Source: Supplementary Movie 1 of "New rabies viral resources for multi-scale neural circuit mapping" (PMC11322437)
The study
The authors build a set of glycoprotein-deleted rabies viruses (RVΔG) that make infected neurons express various fluorescent or functional reporters, some targeted to particular parts of the cell, and test them in cultured cells and in mouse brain.

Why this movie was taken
It tests a two-colour virus, RVΔG mNeonGreen-T2A-2XMito-dTomato, in living neurons. Superior cervical ganglion neurons from rat embryos were grown in a three-compartment chamber that separates cell bodies from distal axons, and infected in the cell-body compartment. mNeonGreen (green) is a cytoplasmic label; dTomato (red) carries mitochondrial targeting signals and marks mitochondria. Axons were filmed by epifluorescence in the cell-body compartment, close to the middle compartment, with imaging starting from 24 h after infection. Single two-colour view, 60 frames; no clock is printed and the frame interval is not stated for this movie. Scale bar 50 µm.

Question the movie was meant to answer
Can the two labels be told apart in living axons, and what, if anything, do the labelled mitochondria do over time?

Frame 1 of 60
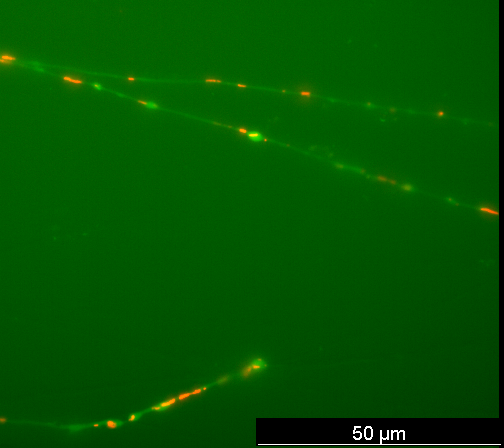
These are axons of sympathetic neurons infected with a glycoprotein-deleted rabies virus, which expresses its genes in the infected cell but cannot make the glycoprotein needed to spread onward. The T2A sequence lets one viral transcript yield two separate proteins: mNeonGreen, which fills the cytoplasm, and dTomato, which mitochondria import. In other neurons, kinesin-1 and dynein carry mitochondria outward and back along microtubules, with many pausing or anchoring where ATP supply and calcium buffering are needed. The movie asks whether these infected axons keep that traffic going.

Both products have already reached the axons, and they are sorted differently. mNeonGreen traces thin, continuous shafts and fills local swellings, while dTomato marks discrete mitochondria, from dots of about 1 µm to rods of 3–4 µm, with bare stretches between them. Two axons, or two branches of one, diverge from a shared path and carry well-spaced mitochondria; one mNeonGreen-rich varicosity holds a mitochondrion. A third axon ends in a rounded tip, with mitochondria crowded in and behind it. That tip could be a growth cone, a retraction bulb or simply where the labelled axon leaves focus. A still frame cannot separate moving from docked mitochondria, so transport remains to be shown.

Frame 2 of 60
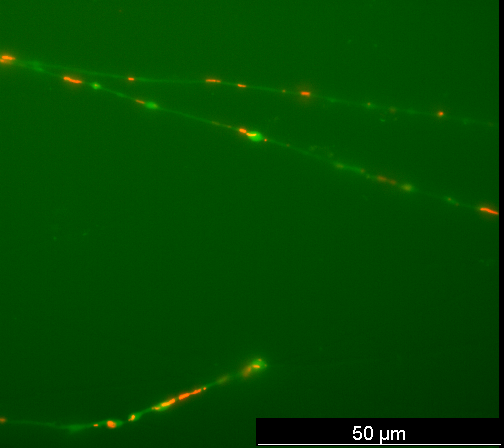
Most mitochondria hold their place over this interval, while a few in the lower of the two diverging axons make short, local movements. The rod beside the second varcosity slides about half a micrometre toward the point where the axons meet, opening a small gap from a swelling that itself stays put. The small mNeonGreen-rich swelling nearer the junction shifts slightly the same way. Inside the large varicosity, the mitochondrion bends and its near end reaches toward its stationary neighbour, so the two now nearly touch; nothing shows that they fuse.

Mitochondria in the other branch do not move, so stage drift cannot explain these shifts. They could reflect brief motor pulls on partly tethered mitochondria or local movement of the axon's cytoskeleton; sustained transport is not yet shown. The direction may be toward the cell body, but axon polarity is not visible here, and the unstated frame interval prevents a speed estimate. The blunt-ended axon and its crowded mitochondria are essentially unchanged.

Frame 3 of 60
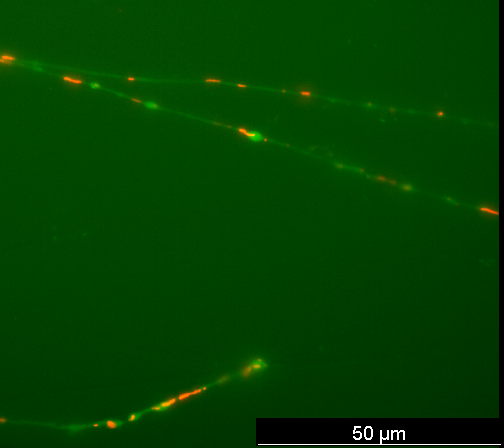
The mitochondria in the lower of the two diverging axons continue the movement that began in the last interval, in the same direction, which makes directed transport more likely than random jitter. The rod beside the second varicosity slides most of another micrometre toward the junction, widening its gap from a swelling that stays put. In the large varicosity, the mitochondrion draws its far end back and now lies mostly at the junction-side edge, leaving much of the mNeonGreen-filled swelling free of dTomato. Its leading end meets or overlaps the stationary neighbour; at this resolution, contact cannot be told from fusion.

Because the varicosity itself does not shift, the mitochondrion is moving through the cytoplasm, probably pulled by microtubule motors: dynein if the junction lies toward the cell body, kinesin-1 if not. The small swelling nearer the junction also creeps slightly that way, so some local axon movement may contribute. Mitochondria in the other branch and the blunt-ended axon stay in place, consistent with docking or pausing.

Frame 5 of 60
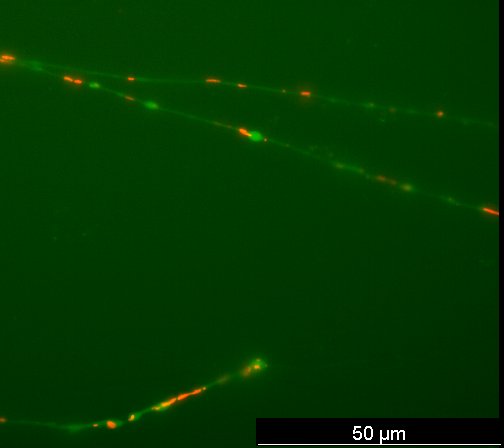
A mitochondrion near the junction in the lower axon appears to divide. Its dTomato signal, a single rod about 3.5 µm long, is now two pieces of roughly 1.5 µm with a narrow gap, while the outer ends have barely moved. In other neurons Drp1 constricts the outer membrane to cut mitochondria into shorter units, and that is the likely explanation here. Two mitochondria that had been touching end to end could look the same; the pieces drawing farther apart would show only that they are separate.

The rod beside the second varicosity keeps sliding toward the junction, by a further 1.5 µm or so, now over successive frames without reversing, so motor-driven transport is the best reading. The large varicosity is left rounder and almost filled with mNeonGreen as its mitochondrion shortens at the junction-side edge. Farther along the same axon, the near end of another rod shifts about half a micrometre the opposite way, which argues against the whole axon being pulled. In the other branch, one dim distal dot also slips about half a micrometre away from the junction, while the brighter mitochondria remain docked or paused.

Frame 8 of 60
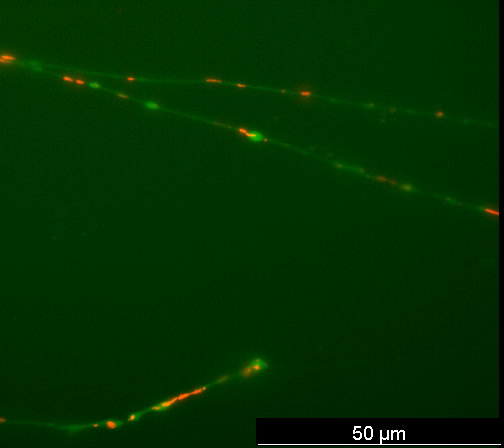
The two mitochondria near the junction now behave as separate units: the piece nearer the small swelling edges about 0.4 µm away while its partner holds still, widening the gap. That fits the separation seen earlier, but does not distinguish recent fission from two touching mitochondria parting.

The rod beside the second varicosity is still being carried toward the junction, another 1.5 µm or so, but at about half a micrometre per frame it is slower than the three quarters it was covering before. It is still some 5 µm from the small swelling. The mitochondrion at the large varicosity reverses instead, stretching one end back into the mNeonGreen-filled swelling as its opposite end stays at the junction side. It is probably tethered at one end and pulled by opposing motors, rather than leaving the varicosity as it had seemed.

The far rod in this axon also continues about half a micrometre away from the junction, so mitochondria move both ways in one axon. Those in the other branch largely stay put. In the blunt-ended axon two crowded neighbours close the gap between them and touch, which is not evidence that they fuse.

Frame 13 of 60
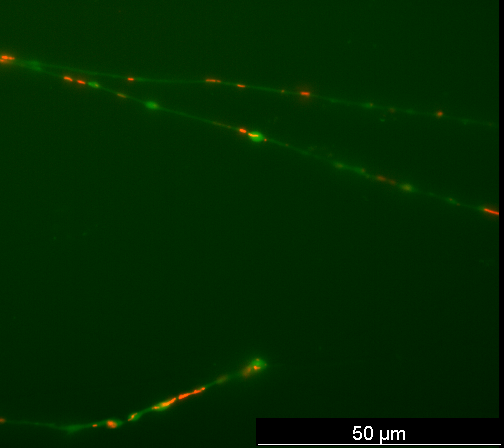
The mitochondria of the lower axon have mostly stopped making progress, so the earlier run now looks like one phase of stop-and-go movement. The rod beside the second varicosity creeps about half a micrometre toward the junction, stalls in a faint mNeonGreen-filled widening some 5 µm short of the small swelling, then slips back slightly. The far rod also reverses, returning roughly 0.3 µm toward the junction. Opposing motors or elastic tethering to the cytoskeleton could explain such reversals, and the widening may be where the rod is held.

In the large varicosity, the mitochondrion pulls away from its stationary neighbour and settles farther inside the mNeonGreen-filled swelling. Their dTomato signals are now clearly separate, so the earlier contact shows no sign of lasting fusion. Its junction-side end has moved too, which weakens my suggestion that this end was firmly tethered.

Near the junction, the two pieces drift another 0.3 µm or so apart. In the blunt-ended axon, the gap between the crowded neighbours reopens, so they had touched without lasting fusion, and a small mitochondrion in a swelling behind them pushes a thin process about 1 µm toward the tip. Mitochondria in the upper branch remain stationary.

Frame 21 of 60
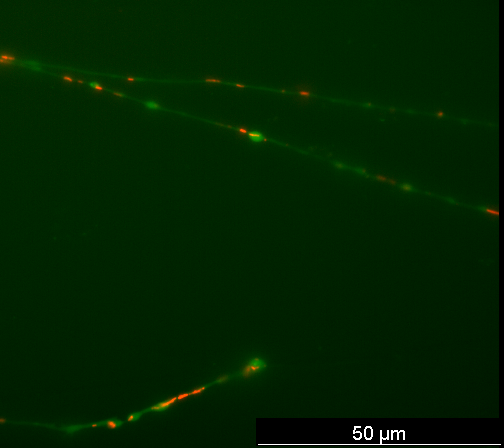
A mitochondrion near the junction probably divides, and its larger part is carried off. The piece nearer the small swelling first stretches toward it, then separates into a dot of about 1 µm that stays behind and a larger unit that travels nearly 4 µm away from the junction, enters the swelling and stalls at its far side. One end pulled by motors while the other is held, with Drp1 cutting between them, would explain this. It is stronger evidence of fission than the earlier split, though two overlapping mitochondria parting is still possible.

The rod beside the second varicosity slips back a little, then resumes creeping toward the junction, for a net 0.7 µm, so it and the departing piece now approach each other. Farther out in the same axon, a small dTomato dot that had only jittered breaks into a sustained run of some 4.5 µm toward the junction. It covers about 1 µm in each of its first two frames and then slows, which motors explain better than drift. The far rod beyond it shifts about half a micrometre outward, so traffic in this axon is clearly two-way.

In the blunt-ended axon, a crowded rod now shows a gap, by division or by neighbours parting. The upper branch's mitochondria remain essentially docked.

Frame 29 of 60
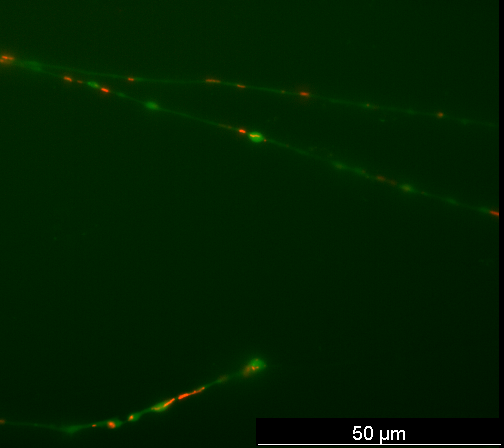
Two mitochondria in the lower axon meet head-on and can no longer be told apart. The bright unit carried away from the junction leaves the far side of the small swelling and moves on another 2 µm or so, while the dimmer rod from the second varicosity keeps creeping toward it. They touch end to end, the rod shortens to a faint tail, and a single compact signal remains that then turns back by a few tenths of a micrometre. Mitofusins and OPA1 could be joining their membranes. In fly larval axons stationary and moving mitochondria do fuse and divide regularly (PMC4705540). Here the rod may simply be sliding alongside its partner, unresolved by epifluorescence, and the dim rod would be hidden by the brighter one.

The mNeonGreen-filled shaft widens where the compact mitochondrion arrives, while the faint widening the rod had occupied remains. The axon's calibre may adjust locally to cargo, as it is known to vary with organelle distribution (PMC6131297), though some dTomato light could add to that signal.

The upper branch is not simply docked: a dim mitochondrion far along it leaves its place and travels about 3.5 µm toward the junction, nearing a stationary dot. In the blunt-ended axon, one gap between crowded mitochondria widens while last interval's gap is less distinct, weakening the case for division there.

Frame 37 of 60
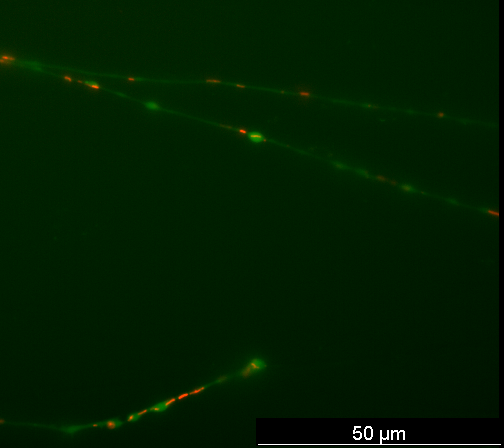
The two mitochondria that met in the lower axon come apart again, so they had probably slid past each other rather than fused. The bright compact one travels about 2 µm back toward the junction, quickest at first, then slows to a stop within the small mNeonGreen-filled swelling. As it slows, a dim rod just under 2 µm long emerges from its junction-facing end, still moving the way the dim rod was moving before the encounter. It is about as dim as before and its partner as bright. Had their matrices joined, dTomato should have evened out between them, since fusion lets matrix contents exchange (PMC3359327). Very brief, partial fusion is not excluded.

In the blunt-ended axon, a rod parts from the mitochondrion in the large swelling and is carried about 5 µm away from the tip. It crosses a smaller resident mitochondrion without taking it along, and now lies between two swellings. The parting could be fission or an overlapped neighbour leaving. The long rod nearer the tip now shows a clear gap.

In the upper branch, the dim mitochondrion reaches the stationary dot, overlaps it, then slips back about 1 µm and is resolved again, another contact without lasting fusion. The large varicosity's mitochondrion straightens in place.

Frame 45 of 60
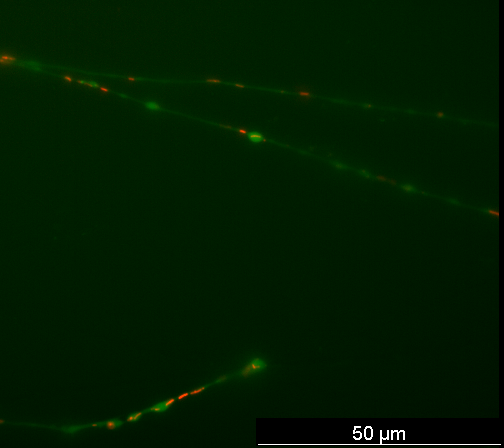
The bright mitochondrion in the small swelling of the lower axon reverses again and travels about 2 µm away from the junction, most of it early in the interval before it slows to a near stop. Its stop in the swelling was therefore only a pause. Such reversals fit an organelle that carries both kinesin-1 and dynein and switches between them; in reconstituted transport, TRAK adaptors driven by dynein exclude kinesin-1, so the motors need not pull against each other (PMC10011603). The dim rod that slid past it does not follow. It stays between the swelling and the dot left by the earlier split, touches that dot for a few frames and parts from it, further evidence that rod and bright mitochondrion are separate.

A small mNeonGreen-rich lobe separates from the swelling and shifts about 1 µm toward the junction, leaving the swelling shorter, while a fainter widening of the shaft moves outward with the bright mitochondrion. Only the second fits calibre adjusting to passing cargo.

In the blunt-ended axon, the short rod between two swellings moves about 1 µm farther from the tip and comes to lie against a neighbour; contact cannot be told from fusion. The separate rods nearer the tip remain apart. In the upper branch the dim mitochondrion moves back onto the stationary dot and cannot be resolved from it. The large varicosity's mitochondrion stays docked.

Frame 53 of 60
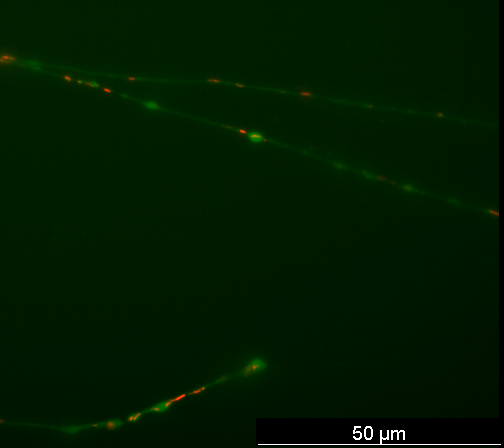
Mitochondria in the blunt-ended axon rearrange again, and two may be joining. The rod beside the swelling thins and dims early in the interval, bridging toward the middle rod. The middle rod then shifts about half a micrometre back to meet it, leaving one nearly continuous dTomato signal about 5 µm long, and opening a wider gap to the next rod toward the tip. Mitofusin- and OPA1-driven fusion is possible, but so is sliding end over end, or one rod partly leaving focus. The next rod also shows a faint break, which could mean fission or separation; one appearance is not enough to decide. The short rod that came to lie against its neighbour still seems to be a separate unit, giving no support for fusion there.

In the lower axon, the bright compact mitochondrion creeps another 0.5 µm or so away from the junction, without reversing, and the slight widening of the shaft goes with it. The lobe that left the small swelling moves a little farther toward the junction. Farther out, the dot that had made the long run and then paused starts again, covering about 1 µm in the same direction as before, toward the junction. The large varicosity's mitochondrion stays docked, and the upper branch's mitochondria shift by a few tenths of a micrometre at most.

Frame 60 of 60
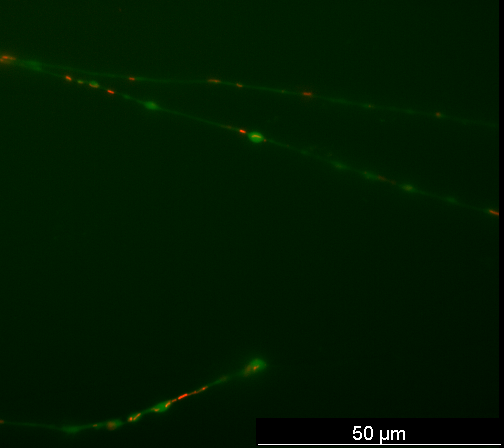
The crowded mitochondria in the blunt-ended axon now form a chain of bright segments joined by thinner, dimmer dTomato. The middle rod draws about half a micrometre toward the tip, leaving a thin strand to the rod beside the swelling, while the next rod thins and reaches back toward it. This weakens the fusion I suggested last time: the strand could be a stretched membrane tube, a constriction before fission, or unresolved overlap.

In the lower axon the bright compact mitochondrion advances another 0.7 µm or so away from the junction, still as one unit. The dim rod it passed now follows the same way, by about 1 µm, and joins end to end with a small dot resident in the swelling to form one curved strand, by contact or fusion. The running dot farther out reaches a stationary rod and merges with its signal, ending an intermittent journey of about 8 µm, the longest in the movie. In the upper branch, one rod shifts about 0.3 µm away from the junction and a distal dot half a micrometre toward it; opposite directions rule out drift. The large varicosity's mitochondrion stays put.

Across the movie, the labels remain distinguishable and the infected axons sustain bidirectional, stop-and-go mitochondrial movement, though most mitochondria travel little. Fission is likely, lasting fusion is not shown, and without uninfected axons the movie cannot show that this traffic is normal.

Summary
Neurons infected with this rabies virus make two proteins from one transcript: mNeonGreen fills the axon's cytoplasm, while mitochondria import dTomato. Both were present in the axons at frame 1. Most mitochondria then travelled little, as expected of docked or paused organelles, while a few moved in both directions, probably by kinesin-1 and dynein. In the lower of the two diverging axons, the dim rod beside the second varicosity crept about 5 µm toward the junction in frames 1–10, stalled, then resumed. A 3.5 µm mitochondrion near the junction became two units by frame 5. By frame 21 its larger part had left a dot behind and moved nearly 4 µm out to a small swelling. It overlapped the oncoming dim rod around frames 26–32, but the rod then emerged on the other side, unchanged in brightness. The bright unit returned to the swelling by frame 37, reversed by frame 45 and crept outward to frame 60. A small distal dot ran about 8 µm toward the junction in frames 13–60, and one dim mitochondrion in the upper branch ran about 4 µm the same way from frame 21. In the blunt-ended axon, a rod left the large swelling after frame 29 and was carried about 6 µm away from the tip by frame 40, while its crowded neighbours separated and reconnected. The frame interval is not stated, so times are frame numbers and no speeds follow.

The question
The movie clearly shows that the two labels can be told apart: dTomato marks discrete mitochondria within continuous mNeonGreen-filled shafts in frames 1 to 60, and a mitochondrion stays distinct even inside the large varicosity (frames 1, 21, 37, 60). It also clearly shows stop-and-go, bidirectional movement of a few mitochondria in all three axons, while most change place little. It answers only partly whether they divide or fuse. Splitting is visible (frames 3–5, 15–17) and probably fission. The clearest apparent merger came apart again, and others, in the blunt-ended axon and the small swelling near the end, cannot be told from contact by epifluorescence. dTomato dims throughout in stationary mitochondria of different axons, as bleaching would do, so fading alone says nothing about mitochondrial health. Axon polarity is unmarked, and without uninfected axons normal traffic cannot be judged.

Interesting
1. Mitochondria often passed or touched without lasting fusion: the bright unit and dim rod in the lower axon (frames 25–36), a rod crossing a resident in the blunt-ended axon (31–36), and a dim mitochondrion that overlapped a dot in the upper branch and slipped back (31–36). The first pair kept unequal dTomato, so their matrices probably did not mix. In fly axons stationary mitochondria do fuse regularly with moving ones (PMC4705540), so contact alone may not be enough. Confidence: high for separation after contact, moderate for no fusion. Test: photoactivate one mitochondrion's matrix label and follow its transfer.

2. The bright unit left the small swelling, returned and left again, while the dim rod passed it the other way. Each organelle probably carries both motors and switches between them, with the swelling as a pause site. Confidence: high for the reversals, low for the site. Test: mark axon polarity, inhibit each motor and map pauses against swellings.

3. A faint mNeonGreen widening moved out, back and out again with the bright unit (frames 21–60), as if the axon's calibre adjusted to cargo, while a separate mNeonGreen-rich lobe left the small swelling toward the junction. Light from dTomato may contribute to the first. Confidence: low to moderate. Test: label the membrane, image in separate channels and measure calibre as mitochondria pass.

